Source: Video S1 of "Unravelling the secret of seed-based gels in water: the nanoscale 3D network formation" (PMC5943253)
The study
The authors ask how chia (Salvia hispanica) and basil (Ocimum basilicum) seeds, whose surface carries a polysaccharide mucilage, turn water into a gel. They vary solvent, pH and seed-to-water ratio, measure gel mechanics, and image the material by optical and electron microscopy.

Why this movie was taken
It is the live optical recording of seeds meeting water. Two whole seeds were fixed with glue about 1 mm apart in a well of a multi-well plate, the microscope was focused, a few drops of water were added, and recording started immediately. The view is greyscale, single panel; no dye is mentioned for this recording. The large dark bodies are the seeds. The movie opens with a title card. The card and the methods say chia, but one passage of the text calls the seeds basil, so the species is slightly uncertain. Snapshots in the paper run from before water to 13 min after; the first and last frames show no clock or scale bar, and playback speed is not stated.

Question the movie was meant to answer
What happens at the seed surfaces and in the space between two neighbouring seeds after water is added, and how quickly?

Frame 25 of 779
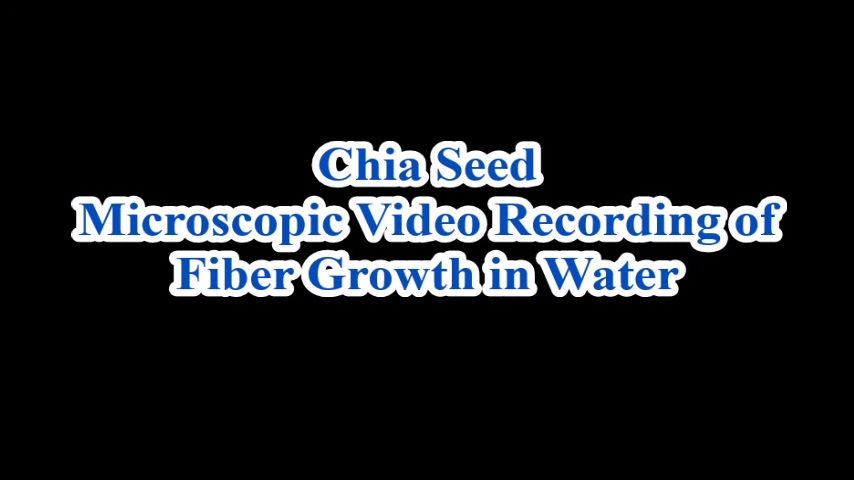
The system is the mucilage coat of a chia "seed", which is botanically a small dry fruit, a nutlet, with the true seed inside. In chia and other mint-family nutlets, cells of the outer fruit wall fill with polysaccharide during development, then die and dry with that cargo tightly packed. Chia mucilage is known to be rich in xylose, glucose and glucuronic acid units. Its charged, hydroxyl-rich chains draw in water osmotically and swell until the outer cell wall ruptures, and the mucilage spreads as a capsule, with cellulose fibrils commonly helping to hold it to the fruit. In nature the capsule probably holds water around the embryo and sticks the nutlet to soil.

The experiment fixes two nutlets about 1 mm apart and adds water, probing how fast each coat expands and whether the two capsules meet and join into a shared gel. The title calls this "fiber growth", but release within minutes would need no cell division or new synthesis; stored polymer hydrating and unfolding is the likelier process.

This frame shows only the title card, which names chia, so the nutlets' state cannot be read yet. Because recording began just after wetting, the first seed images may already show hydration under way.

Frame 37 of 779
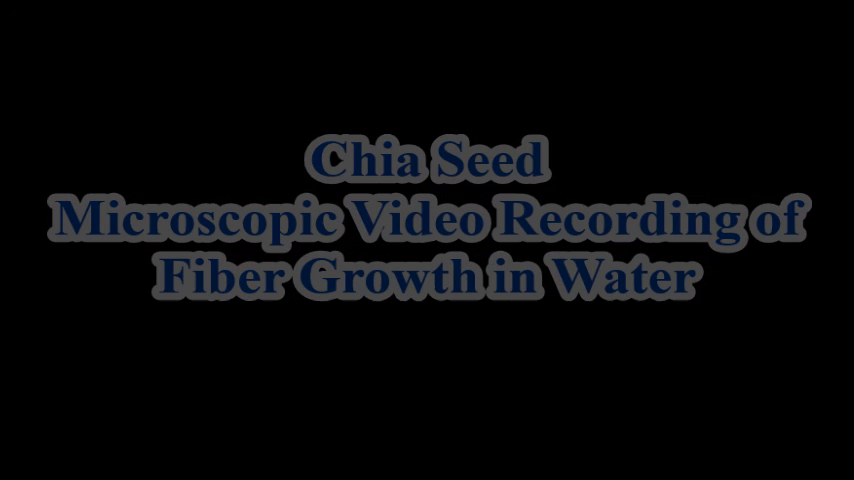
The nutlets are still out of view: the title card is only fading out, so this interval says nothing about the mucilage coat, and the elapsed frames cannot be counted as hydration time.

When the nutlets appear, the first thing to judge is how far their coats have already swollen. In other mucilage-bearing seeds and nutlets, release starts within seconds of wetting, because the polymer is already made and only needs water, so a bare, sharp fruit wall would point to a very early moment, or to a coat too transparent to see. That second possibility matters here: hydrated mucilage is mostly water and bends light little more than its surroundings, so without dye the capsule's outer edge may be faint. Fibrils, trapped particles or a shifting boundary in the gap between the nutlets would probably be the more dependable signs of its spread.

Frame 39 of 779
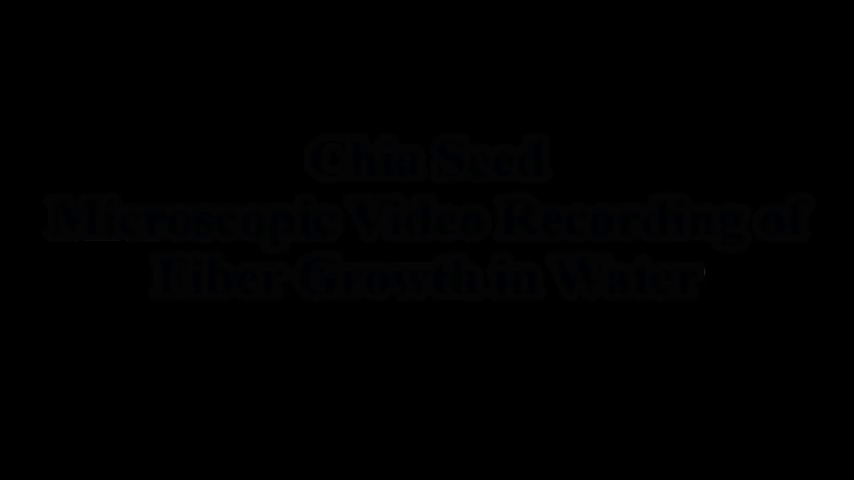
The nutlets and their mucilage still cannot be seen: the title card has faded almost to black, so this interval shows nothing of hydration, neither its start nor its absence.

Once the nutlets appear, the pace of spreading will help identify the process. A swelling gel generally expands fast at first, when the packed polysaccharide is most concentrated and its osmotic pull is strongest, then slows as the chains dilute and the network resists further stretching. A front that decelerates away from each fruit wall would therefore fit swelling of stored mucilage, while steady extension at a constant rate would call for another explanation. With two nutlets facing each other, the gap adds a second test: two capsules that merely touch should keep a boundary, whereas chains that interpenetrate and entangle would probably blur it into a continuous gel.

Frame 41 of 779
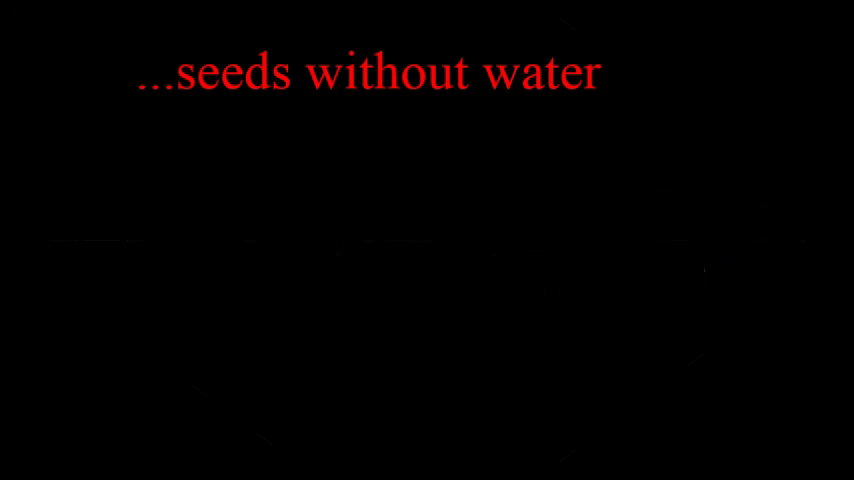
The nutlets are about to be shown dry, with their mucilage presumably still packed inside the dead outer cells of the fruit wall: the caption now reads "seeds without water", although the image behind it is still too dark to show either nutlet. This corrects my first note, which expected the opening seed images to show hydration already under way.

A dry starting view is useful because it gives each fruit wall's bare outline and the unfilled width of the gap, against which any later material can be judged. In dry plant polysaccharides generally, chains sit close together, hydrogen-bonded to one another and hardly mobile, so the coat should stay put until water loosens those contacts. Anything already projecting from the dry walls would more likely be surface debris or glue than released mucilage.

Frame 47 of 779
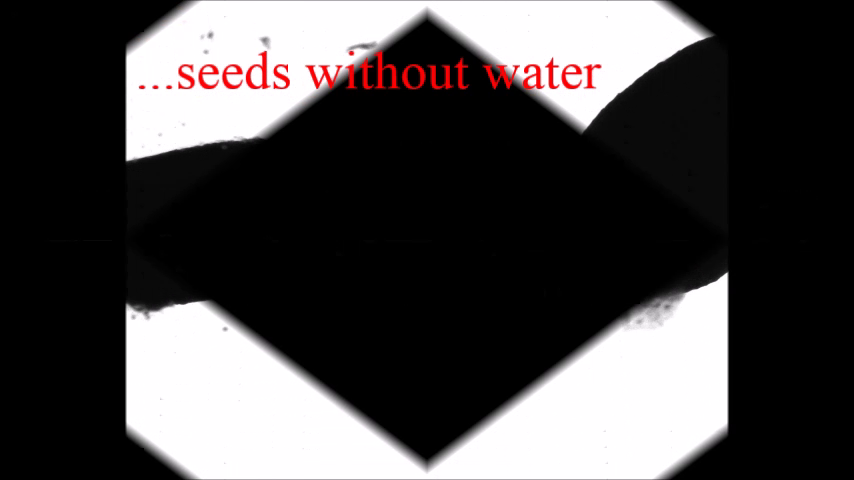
The nutlets are dry and at rest, their mucilage apparently still locked inside the outer fruit-wall cells. The parts of the two fruits uncovered so far, with the gap between them still hidden by the video transition, are opaque, and most of their visible edges are compact, with no capsule around them. The opacity fits a thick, pigmented, lignified wall around a dense embryo, which lets almost no light through, so the coat can be followed only in silhouette. In air, a projecting layer of polymer would bend light strongly, so the missing halo is better evidence here than it would be in water.

The exceptions are slight fraying and grains along one nutlet and a speckled, translucent flap under the other. Under the dry caption, these are more likely glue, debris or loosened outer wall than released mucilage, and should be discounted when swelling is judged later.

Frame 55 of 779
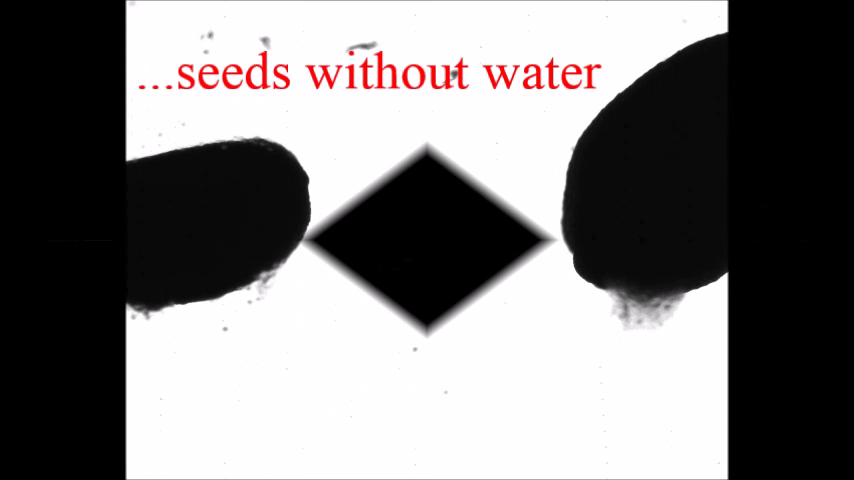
The nutlets remain dry and inert, and nothing in them changed over this interval; the clearing transition simply uncovers more of them. The two facing ends now show bare, compact fruit wall, and the visible part of the space between them holds only a few specks, so no mucilage bridges it there, though its centre is still covered. This extends the dry baseline to the surfaces that matter most.

If the stated 1 mm spacing is right, each coat would have to advance about half a millimetre for the capsules to meet midway. That is a large fraction of a nutlet's thickness, and far more than a single layer of outer wall cells could span without great swelling.

The translucent flap and a frayed patch on the other nutlet's lower flank keep their shape, as expected of dry material. Both lie beside the gap rather than in it, so later growth across the gap should be easy to tell from them.

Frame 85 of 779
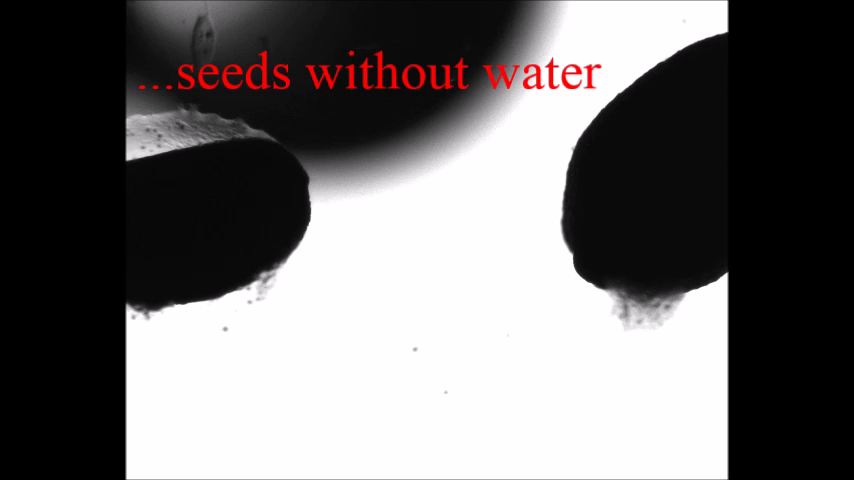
The nutlets are still dry as far as can be judged: their outlines are unchanged, and the gap, now fully uncovered, holds no mucilage. Water is probably arriving, because a broad, blurred, curved shadow falls abruptly across the far flank of one nutlet and reaches the edge of the gap, as an out-of-focus drop or dropper above would cast. The other nutlet is untouched.

A translucent, wrinkled, speckled layer also appears along the shaded flank. It could be mucilage bursting out on first contact, but specks within it sit where they lay before, whereas a swelling gel should have carried them outward. An isolated oval film beyond the nutlet appears the same way around stationary grains. Both are more likely transparent glue, previously lost in the saturated background. I therefore overstated the missing halo as evidence for a bare wall: a thin clear layer could have been hidden.

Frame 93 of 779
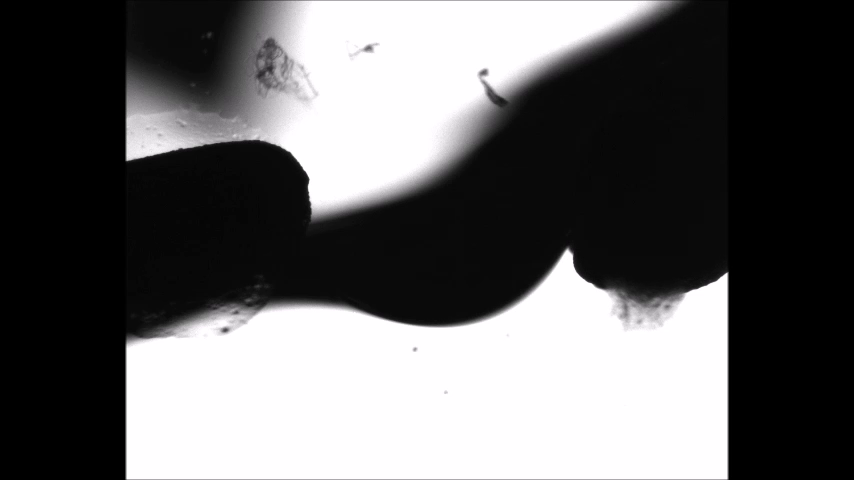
Water has now reached the nutlets, so hydration of their outer fruit-wall cells can begin, though no mucilage is yet visible. Between the fruits, the broad dark band is most likely the steep edge of the spreading water, which deflects light away. Its sharp leading line bulges through the gap and catches at the second nutlet's tip, as a contact line wetting solid surfaces would. That nutlet's lower end and flap still look dry, so the two coats, and parts of each, probably start hydrating at slightly different times.

The first nutlet's facing end, now behind the front, keeps its bare, notched outline. Polymer may already be swelling inside the cells, but any thin, clear capsule would be hard to see in water.

Glue gains support as the identity of the clear layers: the upper one keeps its outline but loses contrast once wetted, and another appears around stationary specks on the lower flank. The fragments behind the front are probably debris carried in by water, not released fibrils.

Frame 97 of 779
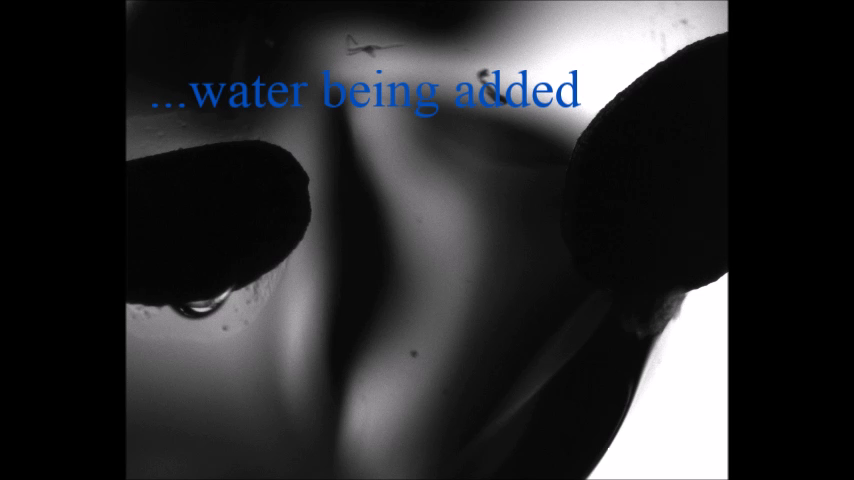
Both facing ends are now wetted, so mucilage hydration can begin across the whole gap, but neither nutlet shows a released capsule yet. The water front stayed pinned between the fruits, then suddenly passed through the gap. Its edge now runs down from the second nutlet's flap, leaving the area beyond still dry. The smooth bright and dark bands between the fruits probably come from the curved water surface bending light, not from polymer, because fibrils should be finer and rooted in the walls.

A round, sharply rimmed body against the first nutlet's lower flank is most likely trapped air. Where it touches the wall, it may delay hydration locally. Both fruits keep compact edges, although a clear, nearly water-matched coat could still be missed.

Not all the fragments drift as my last note implied: two held position through the flood, so they are probably stuck down, while the mesh-like one shifted and is no longer visible.

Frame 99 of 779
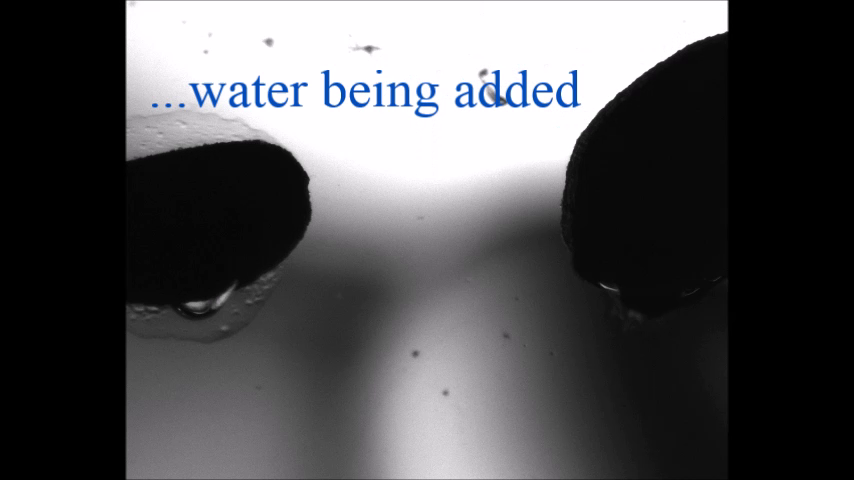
Water now surrounds both nutlets, so hydration can begin over most of the exposed fruit wall, yet neither has released a recognisable mucilage capsule. The water edge that left part of the second nutlet dry has swept out of view, and no fibrils cross the gap. Polysaccharide may already be swelling inside the outer cells, before they rupture.

A thin, rough, partly translucent rim shows along the second nutlet's facing end. It could be outer cells starting to hydrate, but the light there also improved, so this may be wall texture previously lost in shadow; only continued outward growth would decide.

That nutlet's lower end seems to bulge, but bright glints follow its former wall line, so the dark addition is more likely trapped air than swelling. The first nutlet's bubble also remains, and both pockets could delay local wetting. The clear layers around the first nutlet have crisp outer edges and embedded specks that stay put, still favouring glue over an expanding gel.

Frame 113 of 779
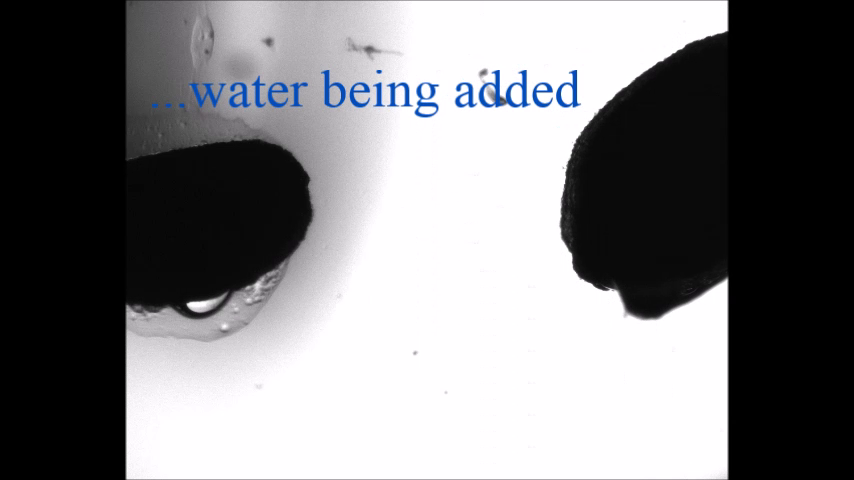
The outer fruit-wall cells are probably taking up water, but neither nutlet has yet released an obvious mucilage capsule. The second nutlet's rough facing rim persists after the moving water surface clears, and becomes slightly more granular, with tiny specks just outside the wall. This could be the first outer cells swelling or rupturing, which would raise bumps before a continuous layer forms, but the change is close to the limit of what can be resolved. The first nutlet's notched end is almost unchanged.

The empty-looking gap is weak evidence against released gel. The clear layers around the first nutlet vanish when the background saturates, then reappear with much the same outlines when a new shadow, probably another drop arriving, falls across it. That stability again favours glue, and shows that a transparent capsule could be hidden in the same way.

The dark, smooth-edged projection under the second nutlet and the first nutlet's bubble hold their shape, as pinned trapped air would.

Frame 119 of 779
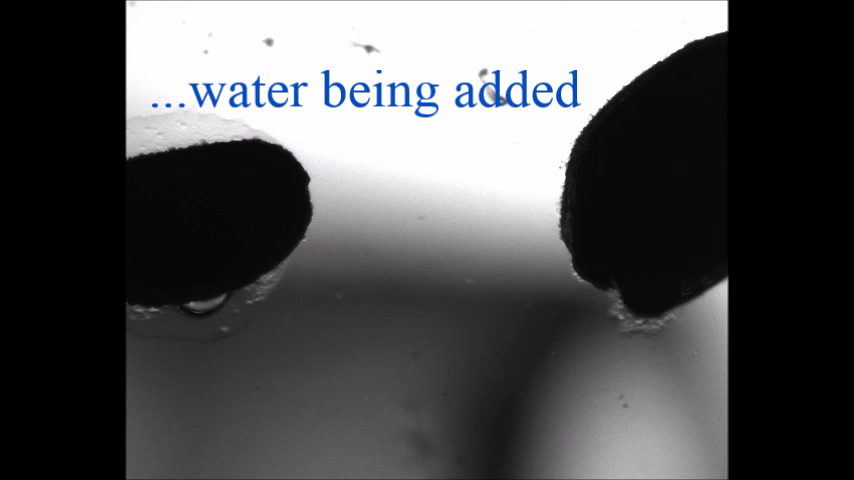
The second nutlet's outer fruit-wall cells are probably beginning to swell and release mucilage, but only in a thin, patchy layer. Beads and short projections now roughen its facing rim. They persist while the refracting bands of the moving water surface shift across them, so the granularity noted earlier is unlikely to be just a lighting effect. Separate bumps fit individual wall cells or small groups hydrating at slightly different rates, before their polymer merges into a capsule.

Beneath this nutlet, a translucent, lumpy fringe shows around the smooth projection, but the projection itself keeps its outline, as pinned air would. The fringe was not visible in the brighter light at the start of this interval; it appears with the passing shadow, where the speckled flap lay when dry. It is therefore more likely old flap or glue made visible by the light than released mucilage.

The first nutlet has changed less, and its surrounding layers keep their outlines, still favouring glue. No fibrils bridge the gap, although transparent gel could be missed.

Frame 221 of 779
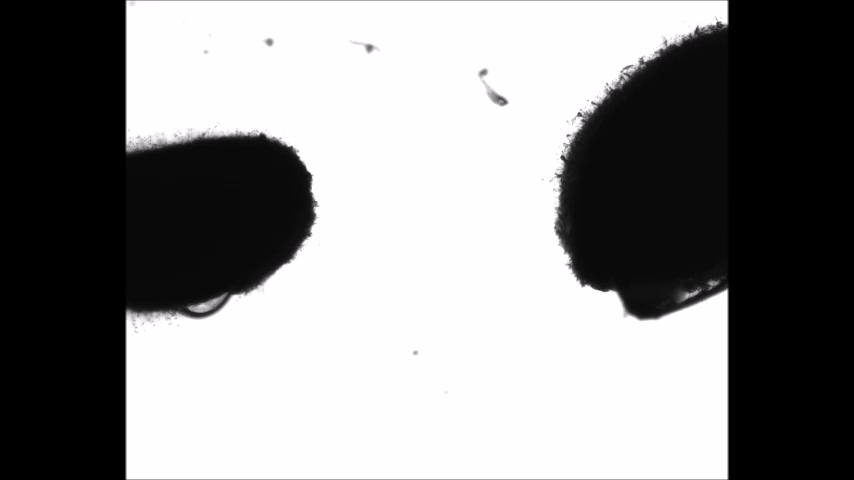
Both nutlets are now releasing mucilage: hydrating polysaccharide is probably swelling out of the outer fruit-wall cells and rupturing their walls. Scattered bumps become a near-continuous fringe of bristles that lengthens steadily on the second nutlet, while a finer, hazier fringe rises from the first nutlet's flanks. Once the last water-surface shadows pass, progressive outward growth from the wall under even light separates this from the earlier lighting effects.

The dark bristles and grains are probably not the whole coat. Many grains sit just off the wall without drifting away, so nearly clear gel may be carrying wall fragments and fibril bundles outward. The fringe still spans under a tenth of the gap, is shorter at the first nutlet's facing end than on its upper flank, and leaves debris in the gap undisturbed.

The smooth pockets under both nutlets persist, fitting trapped air that keeps water out, although a brighter, grainy strip opens inside the second one. The translucent fringe beneath the second nutlet vanishes again in bright light, as expected of the old flap or glue.

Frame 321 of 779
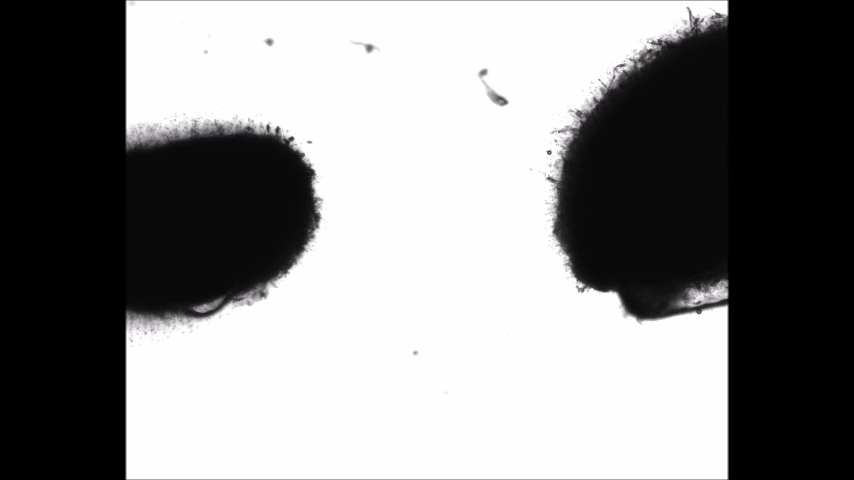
Both mucilage coats are still expanding, as swelling polysaccharide pushes material outward from the ruptured outer fruit-wall cells. The first nutlet's flanks now carry a deeper, denser, faintly streaked haze, and the second nutlet's bristles lengthen, with some tangling. At the first nutlet's shoulder, dark fragments rise from the wall and stand roughly perpendicular to it, while one moves steadily outward with no visible attachment. Debris out in the gap stays still, so a general current is an unlikely cause; nearly clear gel is probably lifting these pieces of cell wall, and its true front may lie beyond them.

Growth remains uneven, smallest at the facing ends, perhaps because release differs around the fruit or because clear gel hides it there. Below the first nutlet, a translucent, ragged mass emerges beside the persistent bubble. Under the second, the smooth boundary is pushed outward as grainy material fills behind it, so my trapped-air reading may be incomplete: swelling mucilage could be lifting the flap or displacing air. The coats have not visibly met.

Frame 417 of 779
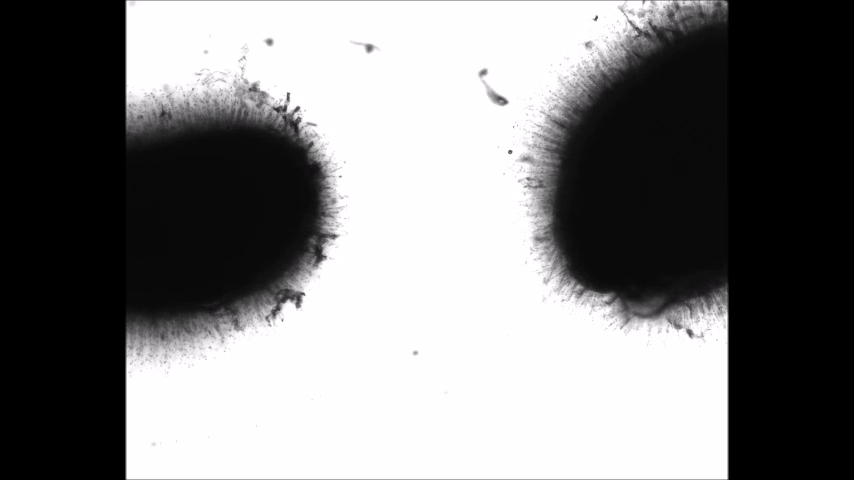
Both nutlets' mucilage coats are now opening into radially streaked fringes, as hydrating polysaccharide probably extends fibril bundles or columns out of individual fruit-wall cells. In other mint-family nutlets, cellulose fibrils run through the mucilage and hold it to the wall (PMC6057646); rooted, wall-perpendicular streaks fit that, though composition is not shown here.

The facing ends, which lagged before, now join in, and together the fringes span roughly a quarter of the gap without meeting. Growth per frame jumps about fivefold near frame 334, on both nutlets at once and by the same factor, then stays close to steady. Two separately hydrating fruits would hardly switch together, so the jump is most likely a change in playback speed and not faster release. Ragged sheets on the first nutlet, probably wall fragments or surface film, are lifted outward, and a small round body advances ahead of the second nutlet's fringe while nearby gap debris stays still, so clear gel may extend further.

Under the second nutlet, the smooth boundary buckles back toward the wall as streaks spread beyond it, favouring swelling that displaces trapped air or a flap. The first nutlet's bubble flattens and fades into its growing fringe.

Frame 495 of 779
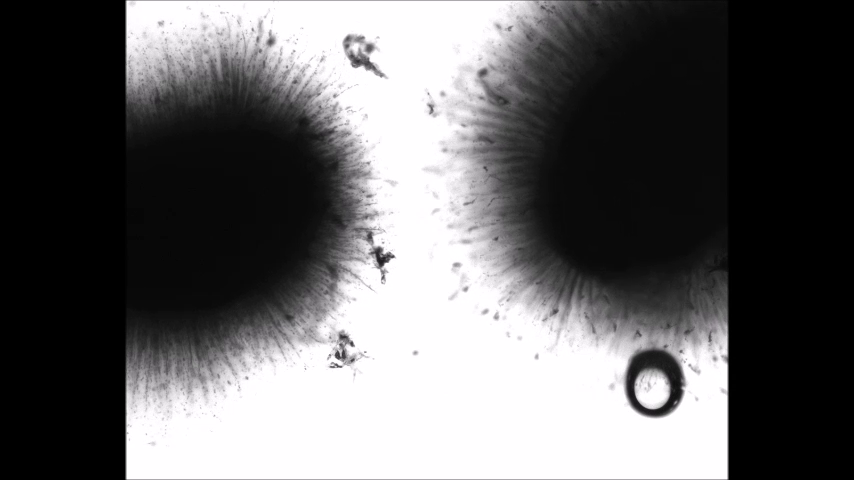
Both mucilage coats are expanding strongly, and the second nutlet has come loose. Hydrating polysaccharide probably drives fibril-rich columns away from the fruit walls; the streaks lengthen while keeping their radial order, so the material seems to remain rooted, not to disperse. Together the visible fringes now span about seven-tenths of the gap, and a clear strip still separates them. Pale flakes ride ahead of the second nutlet's front, and ragged sheets are carried off the first nutlet; these are probably outer-wall fragments lifted by clear gel.

A thick-rimmed bubble squeezes out beneath the second nutlet and detaches, confirming trapped air there, and the vacated wall fills with streaks. Soon afterwards this nutlet lurches slightly away and its coat blurs; it then drifts upward and slides toward its neighbour by nearly a tenth of the gap, so part of the closing is movement of the whole fruit. The first nutlet and the freed bubble hold still, ruling out a stage shift. Swelling underneath may have broken its glue, and losing the air pocket may have unpinned it, though a current could contribute.

The growth rate again steps up on both nutlets together, just before the lurch, so this too is probably playback. The comma-shaped debris stays put as the fringe passes across it, so it is probably stuck to the well; I was wrong to use still debris as evidence against currents.

